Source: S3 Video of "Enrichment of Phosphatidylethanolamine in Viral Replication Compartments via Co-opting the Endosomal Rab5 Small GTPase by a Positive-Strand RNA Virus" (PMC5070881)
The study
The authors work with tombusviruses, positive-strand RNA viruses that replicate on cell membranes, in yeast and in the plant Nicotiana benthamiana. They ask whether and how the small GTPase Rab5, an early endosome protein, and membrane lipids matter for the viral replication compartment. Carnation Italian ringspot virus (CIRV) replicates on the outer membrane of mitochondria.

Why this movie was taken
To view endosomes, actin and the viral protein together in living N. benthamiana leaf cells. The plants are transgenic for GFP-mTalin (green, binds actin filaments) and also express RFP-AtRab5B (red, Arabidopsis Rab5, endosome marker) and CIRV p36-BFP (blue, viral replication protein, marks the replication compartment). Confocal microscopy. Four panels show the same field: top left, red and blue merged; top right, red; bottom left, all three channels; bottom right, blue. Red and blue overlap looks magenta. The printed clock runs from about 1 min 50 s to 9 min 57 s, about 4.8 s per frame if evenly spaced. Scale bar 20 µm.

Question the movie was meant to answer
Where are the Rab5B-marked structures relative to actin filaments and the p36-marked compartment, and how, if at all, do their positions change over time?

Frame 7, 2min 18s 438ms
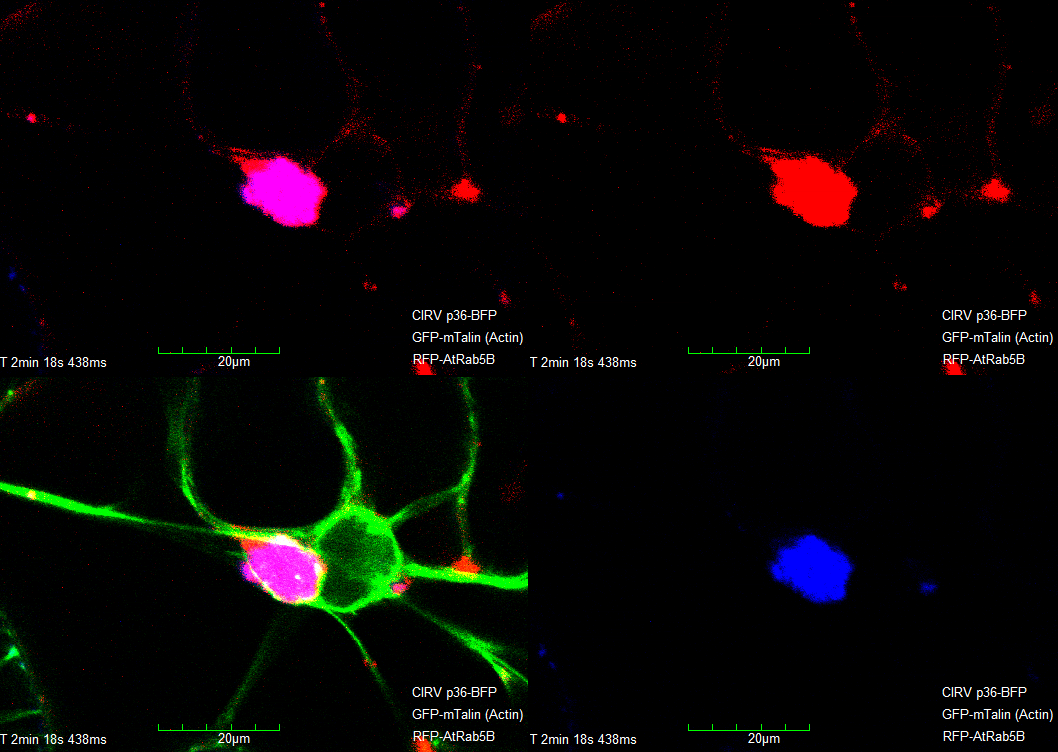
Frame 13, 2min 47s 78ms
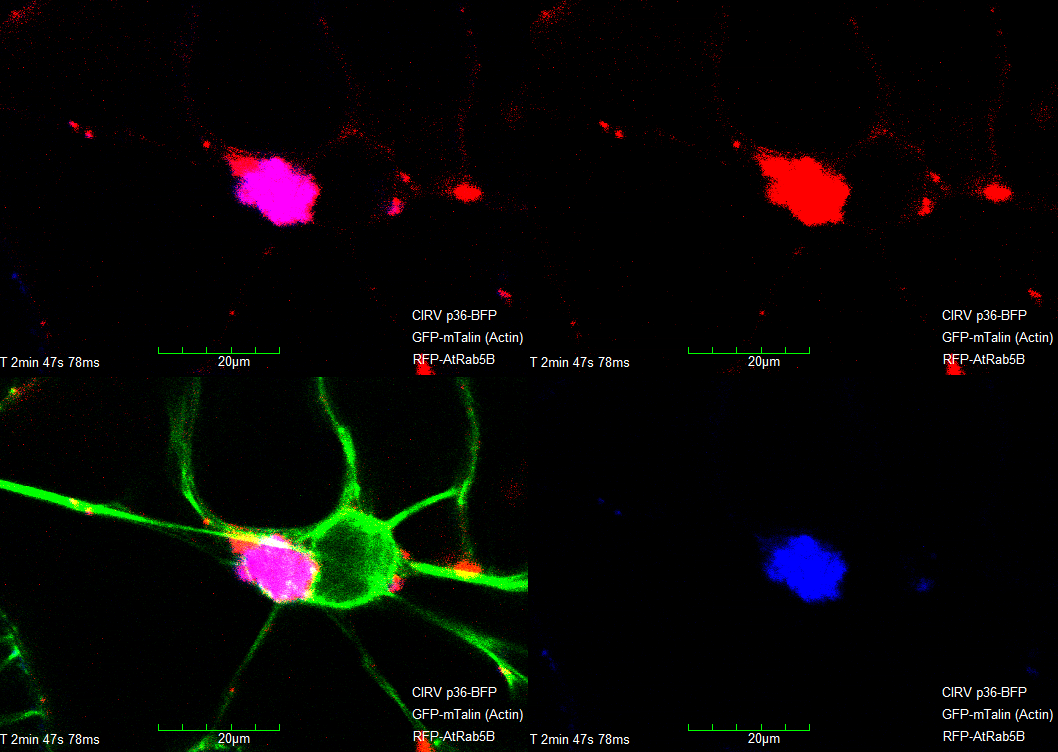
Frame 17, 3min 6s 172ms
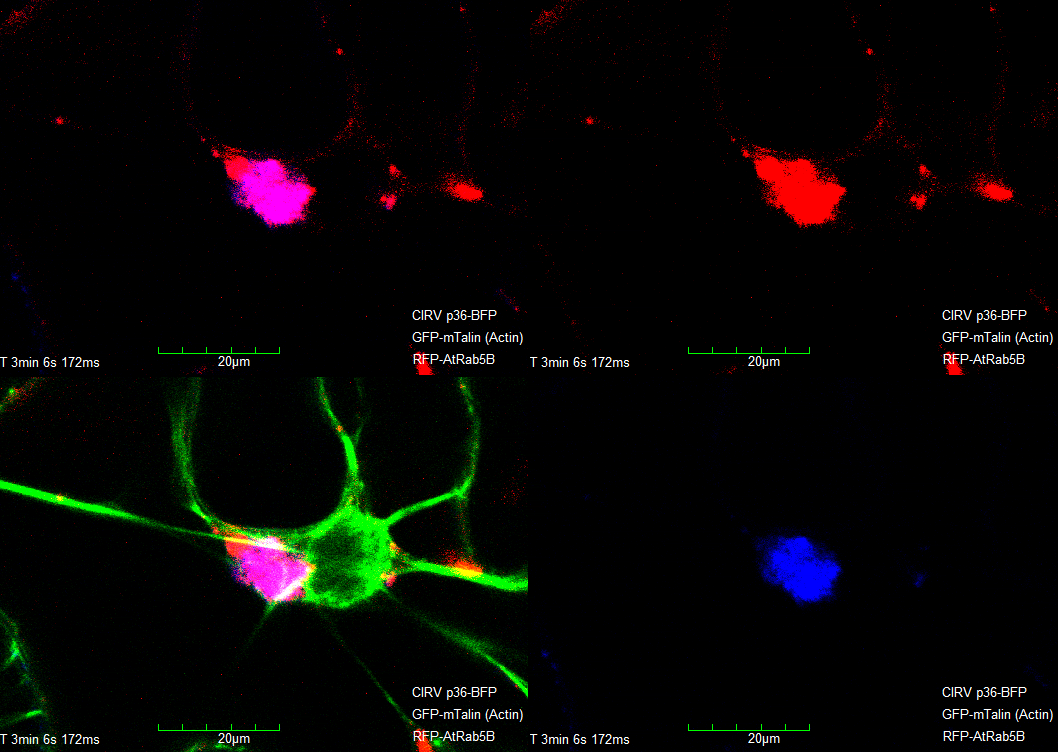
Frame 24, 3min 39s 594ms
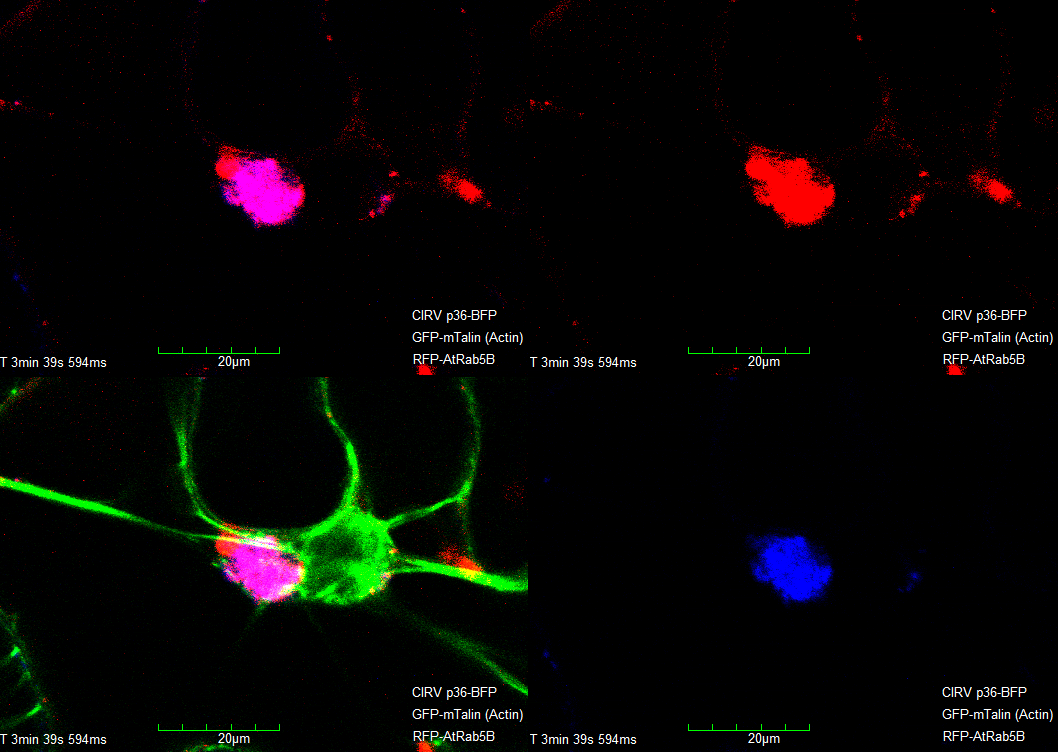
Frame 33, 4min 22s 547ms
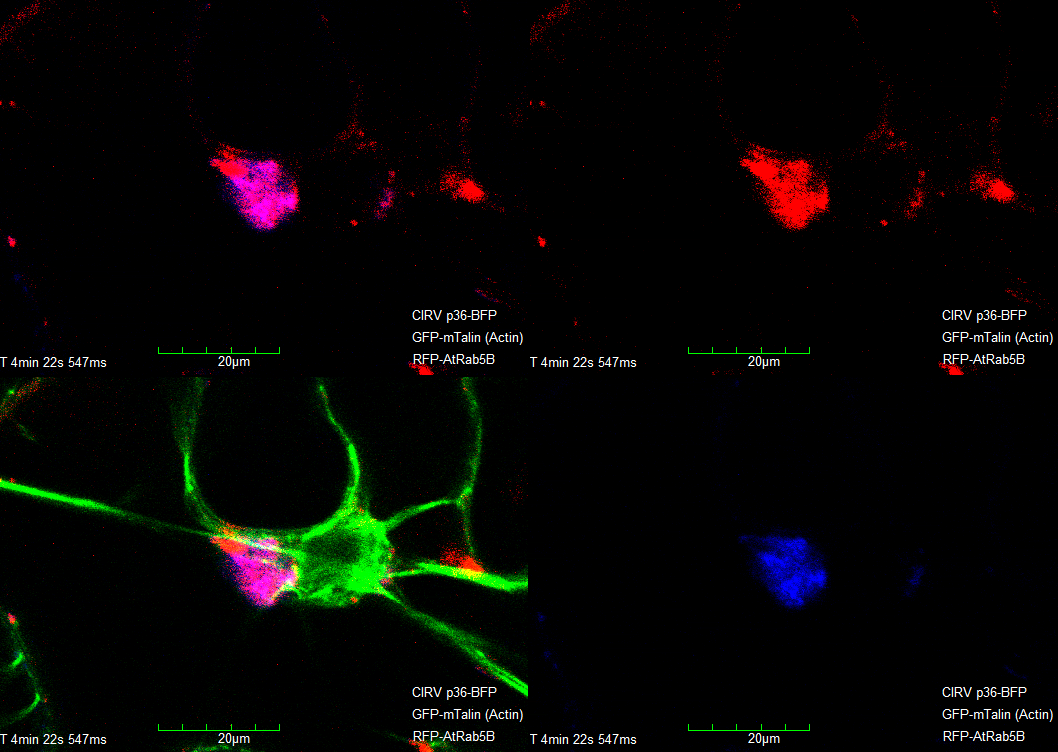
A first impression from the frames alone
Small membranes already carrying both Rab5B and p36 travel on actin far from the main mass. Seen: double-positive puncta appear on the long cable near 2:18, 5:39, 7:43 and 8:50, and on the lower strand near 9:14. Some move inward together with their p36, and one has strong p36. Known: CIRV p36 targets the mitochondrial outer membrane, so a moving Rab5B partner is not expected from its usual location. Inference: Rab5B membranes may meet p36-bearing mitochondria in the periphery and be carried in as pre-assembled units. Pieces may also be shed from the main mass, or the two organelles may only share a track.

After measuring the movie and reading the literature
Small moving bodies carry Rab5B and viral p36
In one plant cell, several small Rab5B bodies moving on an actin cable already carry the viral protein p36 away from the main viral compartment, and they move both toward it and away from it.

What cannot be settled comes first. The set has no mitochondrial marker, virus-free movie or single-colour control for this experiment, and I followed no body securely into the main compartment. So origin, organelle identity and delivery are untested.

What is seen is solid but small: one CIRV cell, one cable. Of 56 blue spots on the cable, 55 have Rab5B beside them, against 7.7% when red is shifted in time. Kymographs show both colours moving, pausing and turning together. Of 134 Rab5B detections on the cable, 55 are clearly p36-positive and 51 clearly not; among bright ones, 47 and 12 of 70. Linking yields 19 segments: 9 double-positive, 4 p36-free, 6 too weak to call. The p36-free segments cluster in one place and time. Cross-talk does not explain the strong bodies: equal red comes with blue from 2 to 166.

The first reader's inward journey is only half the traffic. At one linking limit the 9 double-positive segments split 3 inward, 3 outward, 3 still; other limits give 4/1/3 of 8 and 5/4/0 of 9. Five of the six weak segments drift outward. The longest hand-assigned runs are inward, 9.7 and 14.5 µm. The 5:39 example hardly moves.

One TBSV cell (S2) shows one comparable p33+Rab5B body running inward, after which two spots are seen. S1 shows none clearly. That is 1 of 2 other movies.

The likeliest reading is small p36-bearing mitochondria or small compartments that have acquired Rab5B and ride two-way actin streaming. Static figures in the source fit: small p36 spots overlap Tim21 (Fig 4E) or sometimes Rab5B (Fig 4D), and p36-Rab5B BiFC gives small dots (Fig 2F). A close rival is the authors' own model: Fig 7 draws the viral protein already bound to an endosome's Rab5 out on the actin filament. This movie cannot separate them. Shedding and stable tethering also remain open.

The source therefore anticipates much of the finding. Fig 6G, from this movie, displays a moving magenta body, though the legend calls the bodies red endosomes. A later paper shows that destroying actin inhibits p36-driven mitochondrial aggregation, and potyvirus replication proteins overlap a plant Rab5 compartment. What is left is modest: in this one cell, much of the bright Rab5B traffic on the cable already has p36, and some of it goes the other way. It is a new case of a known kind.

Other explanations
(a) The paper's own model: an early endosome with the viral protein bound to its GTP-Rab5, no mitochondrion aboard. Fig 7 draws p33 already on the endosome out on the actin filament and says CIRV is envisioned likewise. For: every strong blue body has red; lower-ratio bodies (0.17-0.32) fit. Against: high-ratio bodies (0.73, above 1) and p36's mitochondrial targeting. Not separable here. About 20%.
(b) Pieces shed from the main mass or another compartment. For: 3 of 9 segments outward, dim outward body f64-72, satellite p36/Rab5B cluster beside the nucleus, S2 one spot then two. Against: the brightest body enters from the far image edge (f92); no detachment was seen. About 15% as sole source.
(c) Two separate organelles tethered or sharing a track. For: 4 p36-free segments use the same cable. Against: colours stay together through pauses and reversals in the well-linked tracks; two neighbouring bodies at f12-13 each keep their blue. Stable tethering not excluded. About 10%.
(d) Bleed-through or autofluorescence. For: blue correlates with red; no single-label control. Against: at equal red (150-210) blue runs 2 to 166 on the same cable. About 5% for strong bodies; open for the 6 intermediate segments.

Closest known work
NEAREST: PMC5070881 (opened, source). Same: Fig 6G shows a moving magenta body, Fig 7 proposes replication protein on Rab5 endosomes before arrival, Figs 2F/4D show small p36-Rab5B spots. Left as new: the count of p36 on moving Rab5B bodies in S3, and the reversals.
PMC8260003 (opened passages): actin destruction (RavK) inhibits p36-driven mitochondrial aggregation; states Rab5 endosomes are delivered on actin; no Rab5-p36 co-transport in what I read.
PMC4749184 (opened passages): p33 compartments at actin cable crossings; dominant negative myosin XI-K inhibits replication; no moving p36+Rab5 bodies in what I read.
PMC6342326 (opened passages): Vps34, PI3P and Rab5 at tombusvirus compartments; no such tracking.
PMC8812904 (opened passages): potyvirus 6K2 overlaps ARA7(Q69L) late endosomes, so viral membranes with a plant Rab5 are known elsewhere.
PMC7997005 (opened by keyword): nothing relevant returned.
PMC3656112, PMC2573885 (abstract openings only): actomyosin-dependent 6K2 vesicles; p36 mitochondrial targeting.

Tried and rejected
Net inward delivery: not supported (3 in, 3 out, 3 still of 9 at 20 px; changes with the linking limit). Bleed-through as sole cause: rejected for strong bodies, kept for 6 intermediate segments. Chance overlap: rejected. Scan lag or leading/trailing structure: rejected, the offset stays on the same side in inward and outward phases and in the main mass. Repeated frames: none. Static blue in the lower left was excluded. The large red body (f52-62, probably a plastid, inferred) was excluded and is not an RFP bleed-through control. A whole-field puncta count was replaced by a cable-only count because edges of the main mass contaminated it.

